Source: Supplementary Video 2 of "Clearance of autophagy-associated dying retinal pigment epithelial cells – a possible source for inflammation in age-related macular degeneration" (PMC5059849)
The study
The authors treat human RPE cells (ARPE-19 line or primary cells) with serum deprivation and hydrogen peroxide (1 mM, 2 h), which induces autophagy and cell death, then co-incubate them with phagocytes in vitro and study their interaction.

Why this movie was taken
It is one of two time-lapse films of the basic phagocytosis assay, apparently without the steroid triamcinolone. According to the methods, dying RPE cells are stained with CFDA-SE (green) and human monocyte-derived macrophages with CMTMR (red), overlaid on a PlasDIC transmitted-light image. The video has no descriptive caption, so it is unsure whether the phagocytes are macrophages (most likely) or living RPE cells, and whether the dying cells are ARPE-19 or primary. Single panel, widefield. The methods state one image every 5 min for 24 h; this file has 150 frames, so its exact span is unsure. A scale bar is at lower right but is hard to read.

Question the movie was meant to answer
How do the red and green cells behave towards each other over time, and does any green material come to lie inside red cells?

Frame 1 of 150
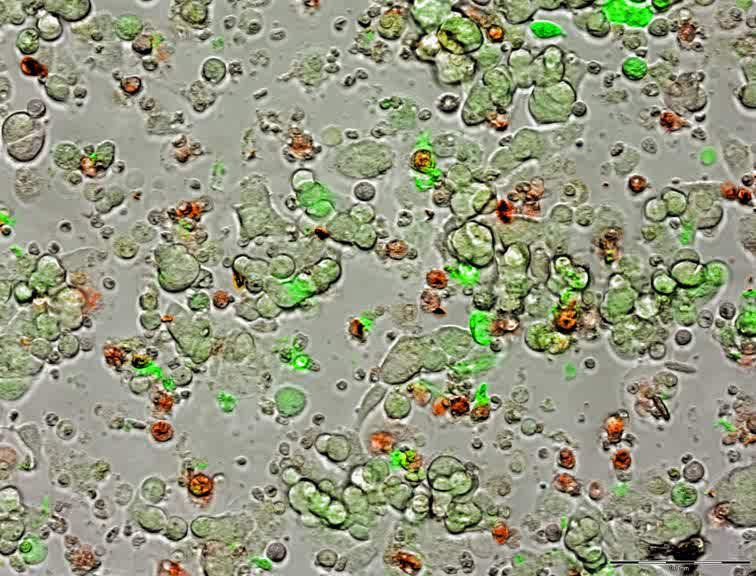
This is a co-culture of dying human RPE cells and the phagocytes meant to clear them. In the eye, the RPE supports photoreceptors and engulfs their shed outer segments; when RPE cells themselves die, neighbours or macrophages must remove them before they rupture and provoke inflammation. In other systems, phagocytes recognise exposed phosphatidylserine, directly or through bridging molecules, then wrap the corpse in actin-driven membrane and digest it. Here CFDA-SE, which binds covalently to intracellular proteins, marks RPE material, and CMTMR marks the phagocytes, most likely macrophages. The test is whether RPE material ends up inside them.

Many RPE cells are rounded, swollen and clustered, with clear, balloon-like lobes, among scattered small bodies. They look injured, but not all need be dying: in stem-cell-derived RPE, the same serum-deprivation and peroxide treatment left about half the cells viable (PMC6412543). Most carry only faint CFDA-SE signal, while a few cells and fragments are intense, perhaps from uneven loading or from dye leaking through failing membranes. The CMTMR cells are smaller, about 15 µm across, compact and granular, single or in small groups. Several already touch brightly labelled RPE fragments, and a few show both dyes, so binding, and possibly uptake, may have begun before filming. In a widefield overlay, though, a fragment lying on a phagocyte looks the same as one inside it; only movement over time can help separate them.

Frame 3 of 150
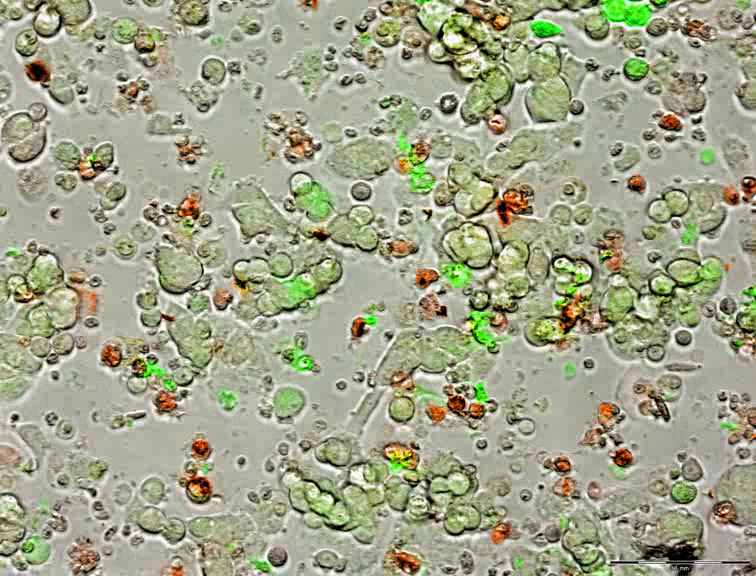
The CMTMR-labelled phagocytes are mobile and searching, while most RPE cells stay where they are. In two frame intervals, about 10 min if the stated rate holds, one phagocyte travels roughly 30 µm, about two of its own diameters, and settles beside another, and others change shape. That is about 3 µm per minute, within the range for loosely attached human monocytes (about 4 µm per minute, against about 1 for macrophages; PMC4848558). Its size and speed fit a monocyte-derived phagocyte better than an RPE cell, although passive drift of a barely attached cell could add to the distance.

Contact appears to deform the dying cells' material. One smooth, intensely CFDA-SE-labelled body turns ragged after the phagocyte beside it shifts onto it, and another fragment, previously overlain by a phagocyte, stretches into two patches with CMTMR signal between them. This is probably actin-driven tugging, although a fragile corpse could also be breaking up by itself. Near the lower blebbed cluster, a phagocyte closes on a fragment already held by another, and the dyes overlap more. That shows closer contact, not yet proven uptake.

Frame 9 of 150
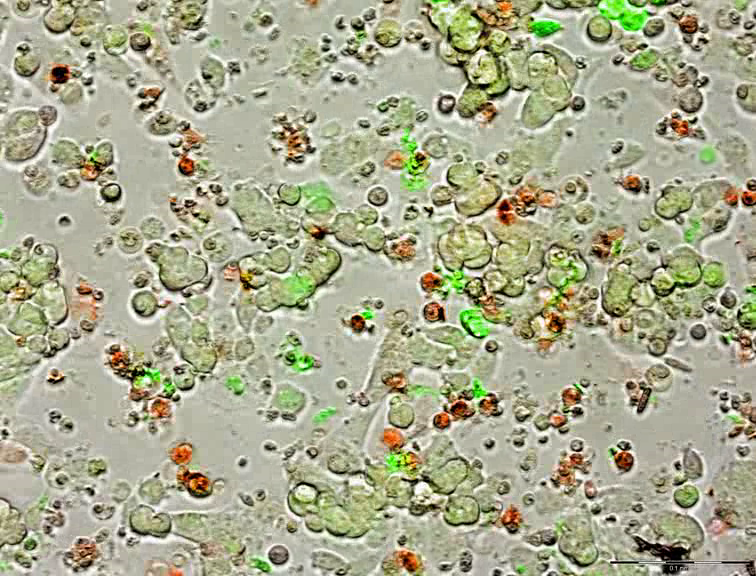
Some RPE cells begin to flatten and spread, while the phagocytes keep making and breaking contacts. Beside the upper cluster, a round, intensely CFDA-SE-labelled cell with no phagocyte attached loses its round outline and becomes low and angular, and its signal dims by about a third, as expected when the same dye is seen through a thinner cell, although bleaching may contribute. Renewed attachment fits better than lysis, so not every labelled RPE cell here is a corpse.

Beside the lower blebbed cluster, the strongest dye overlap comes apart: one CMTMR-labelled cell slides away, leaving a CFDA-SE-rich fragment in the open next to another. The closer contact I noted there was therefore at least partly cells lying over the fragment.

In the central cluster, a swollen RPE body shifts beneath a group of phagocytes and stops being visible as a separate object within about three frames. It was probably pulled in, ingested or burst, though it could simply be hidden. Nearby, a ragged CFDA-SE fragment rounds into a cup against a faintly labelled cell, then into a compact oval as that cell draws off.

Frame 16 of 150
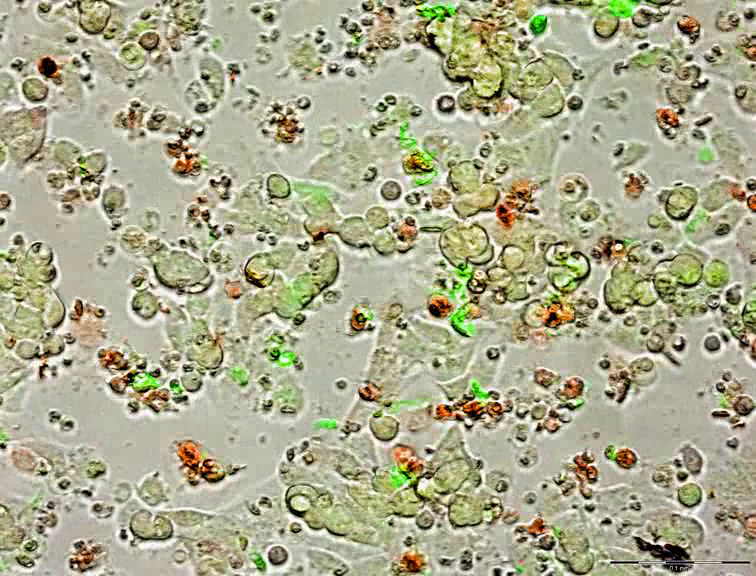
Two processes now run side by side: RPE cells flatten and spread onto the open floor, and the phagocytes mass at the remaining RPE material. Between the upper and central clusters, lumpy, weakly CFDA-SE-labelled RPE cells become a broad, thin sheet with a clear edge, and rounded lobes on the upper cluster's right side sink down toward it; several swellings in the central cluster also shrink or flatten. Because these cells gain a continuous margin as their lobes disappear, renewed adhesion and spreading explain the change better than membrane failure, although lobes that only wrinkle may be leaking. The isolated CFDA-SE-rich body beside the upper cluster becomes more compact with no phagocyte attached, so labelled material can also reshape, or rotate, by itself.

Near the centre, two bright RPE fragments become linked by an irregular strand while two phagocytes converge beside them, ending as one visible CMTMR-labelled body, through overlap or possibly fusion. Below, phagocytes pack into a row under another fragment that stays exposed, so recruitment has not meant uptake. The best candidate for ingestion is a lone phagocyte left of centre: its neighbouring fragment now lies within its outline, but could still be on top.

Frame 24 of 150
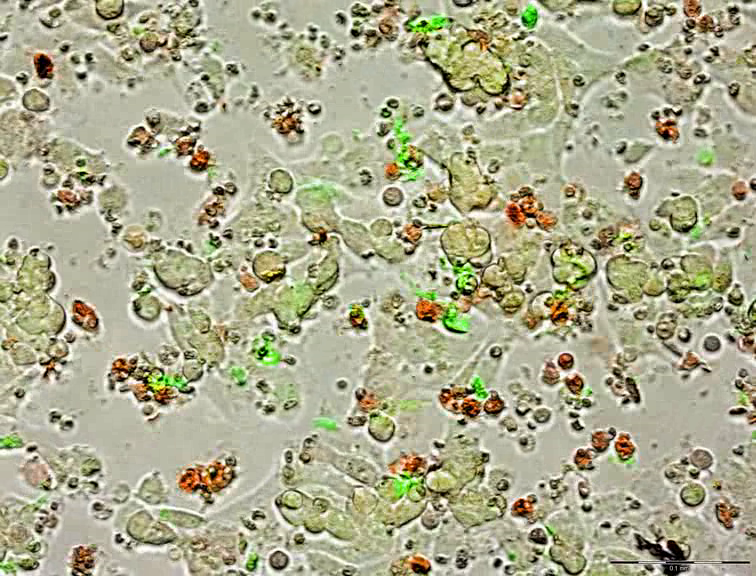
The phagocytes now handle RPE fragments mostly by holding, stretching and carrying them, while neighbouring RPE cells go on spreading. Toward the lower right, a CFDA-SE-rich fragment on one phagocyte's side is drawn into a strand toward a neighbour, then ends beneath the first cell as it moves. Its shifting position at the cell edge suggests surface attachment, probably through adhesion receptors coupled to actin. Just above, more phagocytes gather around another cell holding a fragment, which stays outside.

Contacts also remain reversible: in the upper-centre strand, a phagocyte's strong dye overlap resolves into a CMTMR-labelled cell beside exposed RPE material. Near the centre, two phagocytes reappear on opposite sides of the bright fragments, so the single body I noted was probably overlap rather than fusion; the link between the fragments is then lost. The lone candidate left of centre still shows both dyes, but its fragment shifts about its edge, weakening the case for ingestion.

Beside the upper cluster, clear RPE lobes sink into a flat sheet whose edge advances over open floor. Ground it newly covers gains weak CFDA-SE signal while open ground elsewhere does not, so these are spreading RPE cells, probably survivors of sublethal injury.

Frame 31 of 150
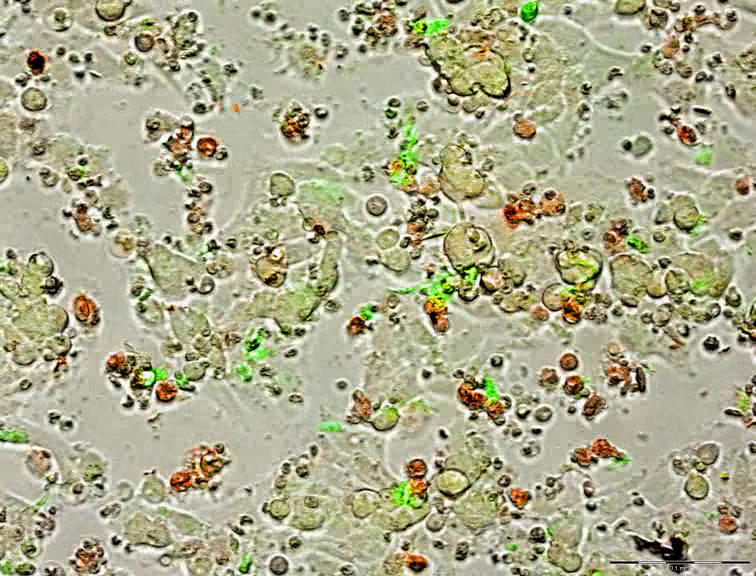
The phagocytes now give the best evidence so far for corpse processing, while an earlier candidate for ingestion fails. Near the centre, a smooth CFDA-SE-rich fragment beside a phagocyte shrinks, then within a few frames becomes a compact, granular body with mixed dye. By the end it is no longer separate: two adjoining CMTMR-labelled cells lie there, one capped by mixed signal, beneath the stranded RPE material. Actin-driven wrapping and uptake would fit, but the cells may have crawled over the fragment or pulled it up into the strand, where exposed signal also increases.

The lone phagocyte left of centre now has its fragment plainly at its side, so that cargo was probably surface-bound rather than ingested. Toward the lower right, another phagocyte moves closer to its neighbours with RPE material still at its trailing edge, while the crowded row below centre leaves its fragment exposed. More swellings in the lower cluster flatten into a thin layer with sharp cell borders, including ones without an attached phagocyte, so the loss of rounded RPE cells there reflects spreading at least as much as breakdown or clearance.

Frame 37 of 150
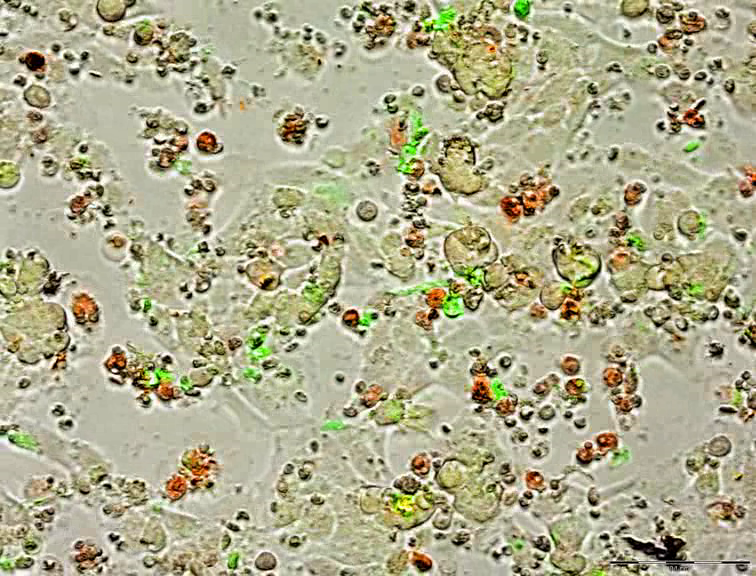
The phagocytes loosen some of their strongest overlaps with RPE remains, so the central event I called the best evidence for processing now looks more like covering or surface handling. The mixed-dye cap there separates over a few frames into a CMTMR-labelled cell beside a rounded, CFDA-SE-rich body, still exposed. In the upper-centre strand, too, a phagocyte shifts off and leaves RPE material outside.

Two better candidates remain. In the lower cluster, mixed signal appears within one frame and persists while a CMTMR-labelled cell stays separate just above, suggesting a phagocyte is working on or under the fragment, or that dyed material has been transferred. Right of centre, a small CFDA-SE spot stays within one phagocyte's outline as that cell shifts, consistent with a small ingested piece, though it could be stuck on top.

Meanwhile, the upper part of a swollen RPE cell in the central cluster crumples into a dark, granular cap with no clearly labelled phagocyte on it; local membrane failure or shedding of blebs as the cell settles would both fit. Toward the upper right, flat RPE cells take more of the open floor, so injury and recovery proceed together.

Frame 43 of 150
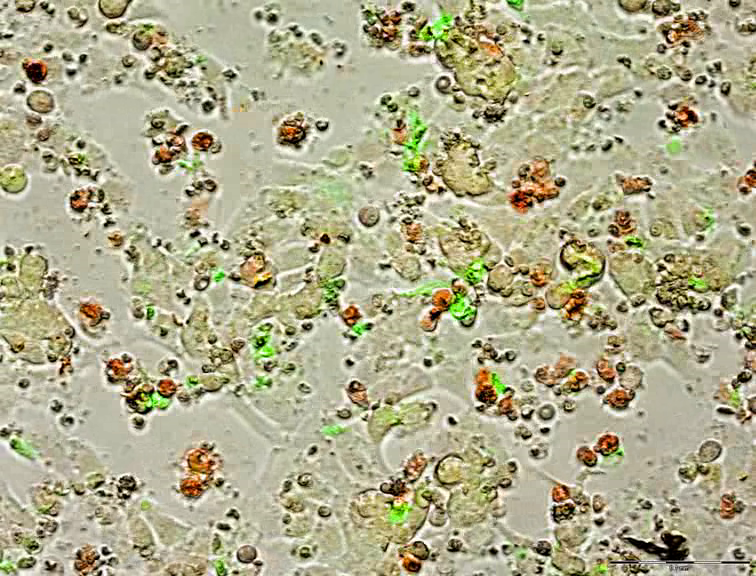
The RPE cells now show two fates at once: some fragment while others flatten and spread. In the right-hand cluster, a smooth, swollen part gives way over about four frames to a mass of small, dark-edged granules. Left of centre, diffuse CFDA-SE signal at the end of an elongated RPE body condenses into a few compact beads, as when a dying cell pinches off apoptotic bodies. No clearly CMTMR-labelled cell covers either site, so fragmentation from within is likely, though weakly labelled phagocytes could contribute to the granules. A large bleb in the central cluster crumples, while toward the upper right thin RPE sheets cover more open floor. Near the granules, another swollen RPE body folds inward, with CFDA-SE signal along the fold and a phagocyte beneath it; pulling or deflation could explain this.

The lower-cluster candidate I noted fails: within two frames its mixed signal resolves into exposed RPE material below a separate CMTMR-labelled cell. The small CFDA-SE spot right of centre fares better. It stays within its phagocyte's outline for several frames as neighbours crowd in, then becomes less distinct. Ingestion remains plausible, but its fading could reflect rotation, focus or overlap as well as digestion. Larger fragments elsewhere remain held at phagocyte edges.

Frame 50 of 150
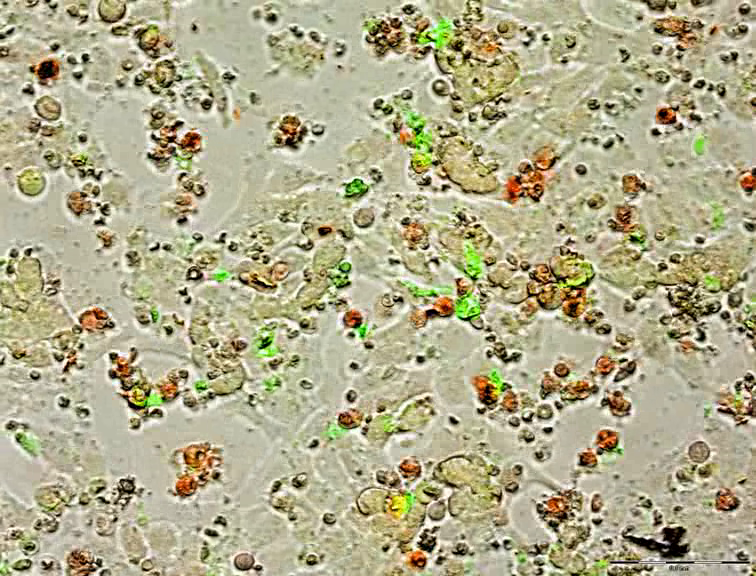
The phagocytes now concentrate on a collapsing corpse, but attachment is still clearer than ingestion. In the right-hand cluster, the folded RPE body I noted shrinks from an open crescent to a compact, wrinkled remnant, with CFDA-SE signal still at its rim and CMTMR-labelled cells packed against it. Membrane failure probably lets it deflate, while the phagocytes may pull or compress it.

In the lower cluster, mixed signal returns almost at once and then alternates with exposed RPE material before dominating the last few frames. My verdict that this candidate had failed was therefore premature: a phagocyte appears to be working repeatedly over or under the fragment, perhaps with partial uptake, but some cargo remains outside.

Upper left of centre, a flat, CFDA-SE-labelled RPE cell that has stayed spread in one place contracts over about four frames to roughly a third of its labelled area while its peak signal doubles, leaving a compact, lobed body. This looks like a spread cell rounding up and dying without a phagocyte on it, so survival after the injury is not always lasting. Toward the upper right, an unattached RPE fragment drifts and alternates between narrow and oval profiles, consistent with tumbling rather than phagocyte handling.

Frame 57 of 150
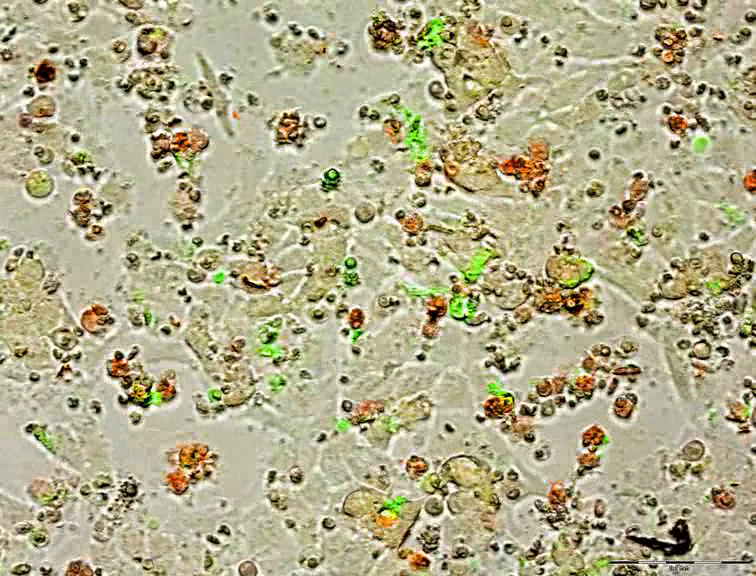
The phagocytes crowd around failing RPE corpses, but their overlaps with cargo keep coming apart. In the lower cluster, mixed signal quickly resolves into exposed CFDA-SE-rich material above a CMTMR-labelled cell and stays that way. This weakens the case for partial uptake there and favours a cell working over or under the fragment. The upper-centre strand also loses its mixed patch, leaving a phagocyte at its lower end.

In the right-hand cluster, the wrinkled RPE remnant rounds up and smooths again, its CFDA-SE signal still along one rim, as phagocytes mass beneath it. Its shrinkage, which I attributed to deflation, was therefore at least partly reversible folding, compression or rotation; reswelling is also possible.

Breakdown and spreading continue elsewhere. The compact granular mass farther right loosens into scattered bodies with no clearly labelled phagocyte covering it, probably because the corpse is losing cohesion. The elongated RPE body below the strand becomes irregular at its upper end and thinner over the last few frames, as phagocytes gather along its side; pulling, membrane failure or settling onto the floor could explain this. Thin, flat cells with sharp borders now run between the old clusters, and the last clear ground toward the upper right is almost gone.

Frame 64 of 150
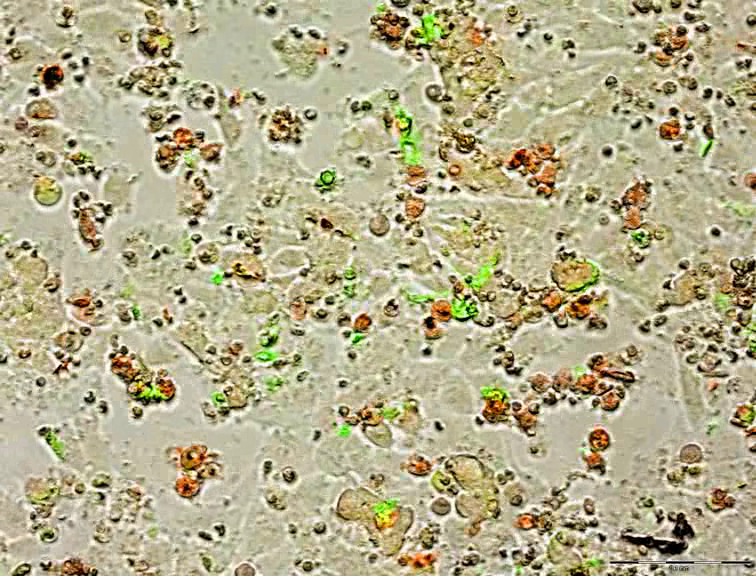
The phagocytes are still gathering and handling cargo at their surfaces, without a convincing new uptake. Toward the lower right, one CMTMR-labelled cell crosses the open gap over several frames and joins the row of phagocytes. Just below, the CFDA-SE spot on a neighbouring cell's side shifts to its lower edge, as expected if adhesion receptors hold it outside while the phagocyte turns or crawls. In the lower cluster, mixed signal still varies beside exposed RPE material. The upper-centre strand regains a mixed patch as a phagocyte moves onto its upper end, another reversible overlap.

In the right-hand cluster, the packed phagocytes spread into separable cells, while the RPE remnant stays smooth and keeps its labelled rim. Gathering there has not yet led to removal.

The RPE layer keeps changing on its own: the swollen upper cluster and the elongated body below the strand become low and granular and grade into flat cells around them, which suits settling and spreading, though leaky cells could look alike. Near the centre, two stacked RPE bodies lose much of their CFDA-SE signal in the last few frames with no phagocyte clearly covering them; leakage is possible, but so is movement out of focus.

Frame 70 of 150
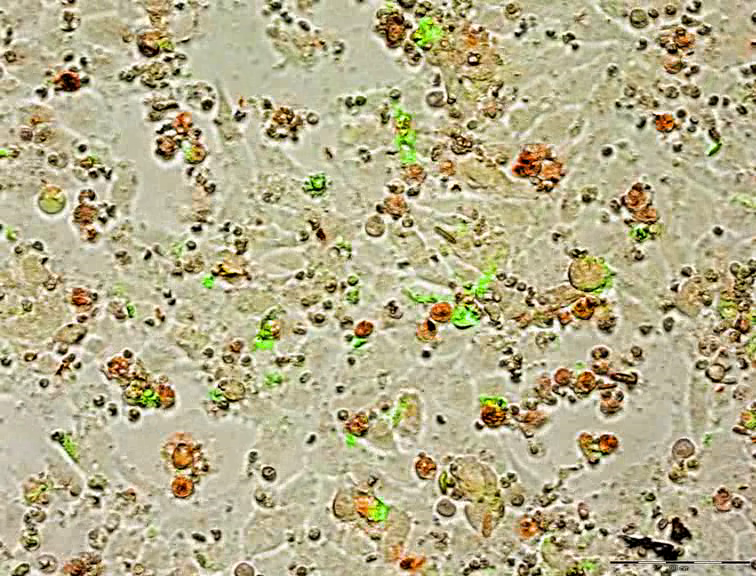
The phagocytes still seek out and grip RPE remains, but they share or cover cargo more clearly than they ingest it. Left of centre, one CMTMR-labelled cell crosses a short gap in about three frames, presses against the side of a tall CFDA-SE-rich remnant and ends partly over it. This directed-looking approach could reflect "find-me" signals from the corpse, although chance contact would look the same. In the upper-left group, three phagocytes surround one small RPE patch; late in the interval the right-hand cell shifts inward and shows mixed signal, a new but very recent candidate for uptake.

In the lower cluster, mixed signal again separates into a phagocyte beside exposed RPE material, further weakening the case for ingestion there. Toward the upper right, loosely arranged phagocytes draw into a compact rosette, probably through adhesion to one another or to hidden debris. The isolated RPE body above centre becomes ragged with no visible phagocyte attached, so breakdown or rotation is likely.

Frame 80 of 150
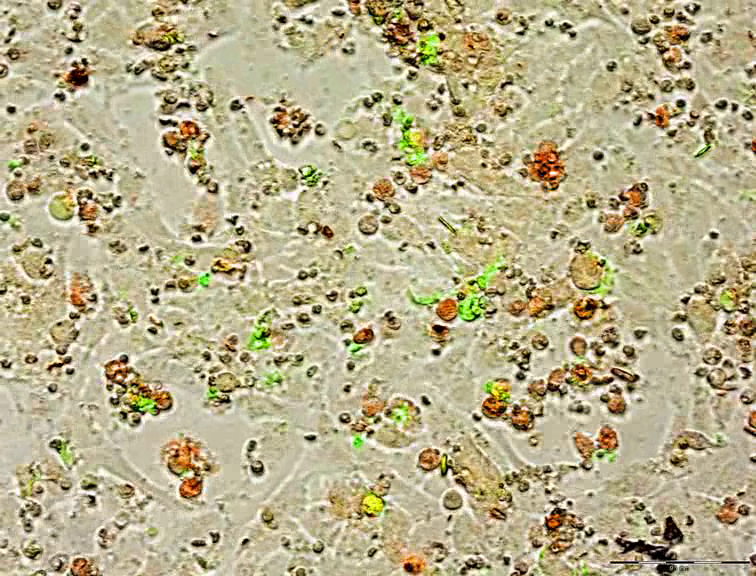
The phagocytes produce the most complete overlap with RPE material so far. In the lower cluster, separate CMTMR and CFDA-SE patches trade places, then by the last frame become one compact, round, double-labelled body. Uptake of the fragment would fit, but stacking has repeatedly come apart here, so the overlap must persist to count. A second candidate forms at the left end of the phagocyte row toward the lower right, where the long-exposed fragment beside a phagocyte shows both dyes over most of its area from about frame 73. The swollen RPE cells around the first candidate flatten, and the balloon-like cluster beside it becomes a low, narrow, granular strip while flat cells with sharp borders spread on both sides; settling and leakage could both contribute.

Toward the lower right, two phagocytes hold one fragment between them. It shifts to their lower edges while both cells separate slightly, which favours surface handling. The upper-left uptake candidate weakens, as some RPE material remains outside its phagocytes.

Farther right, a smooth, round, weakly labelled body becomes spindle-shaped within a few frames, tapering toward a small CFDA-SE fragment. This looks like a living cell attaching and spreading, perhaps a poorly labelled phagocyte or surviving RPE cell, although a collapsing bleb could look similar.

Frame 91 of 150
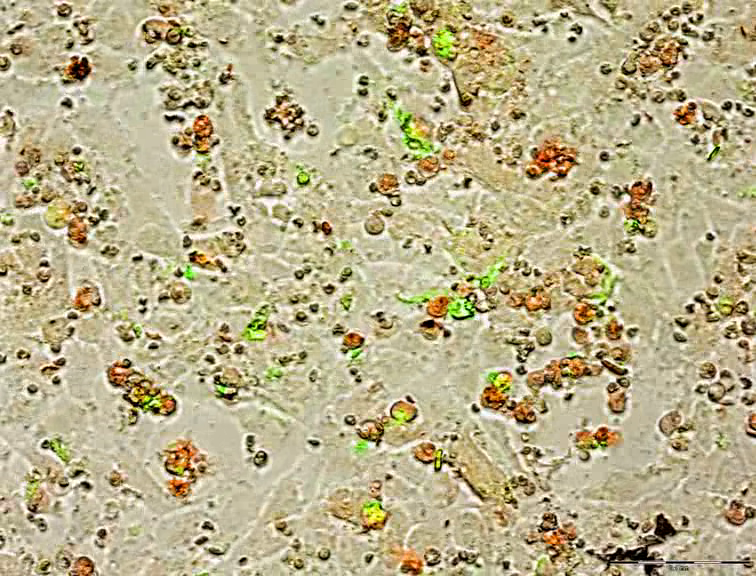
The phagocytes' most complete overlap with RPE cargo starts to come apart: in the lower cluster, the round double-labelled body gains an exposed cap of CFDA-SE material within a few frames, so stacking explains at least part of it. Toward the lower right, the phagocyte pair draws together as its fragment shifts around one cell's edge, then flattens with the fragment between them, again suggesting surface handling. At the left end of the phagocyte row, in contrast, the double-labelled body holds together through the interval, so partial enclosure there becomes more plausible.

A new candidate lies below centre. A broad, granular cell containing CFDA-SE signal contracts into a compact, sharp-edged body, and CMTMR signal then appears over its upper part. A phagocyte may be enclosing the corpse, but could merely lie across it.

The smooth remnant in the right-hand cluster wrinkles again. Near the lower cluster, a smooth, round body stays intact until about frame 88, then within one interval becomes a pale, flat patch with a faint outline and no phagocyte on it. Lysis leaving a ghost, or a rounded cell attaching and flattening, would both fit.

The spindle-shaped cell farther right rounds up again, so its spreading was transient; this reversal makes bleb collapse less likely.

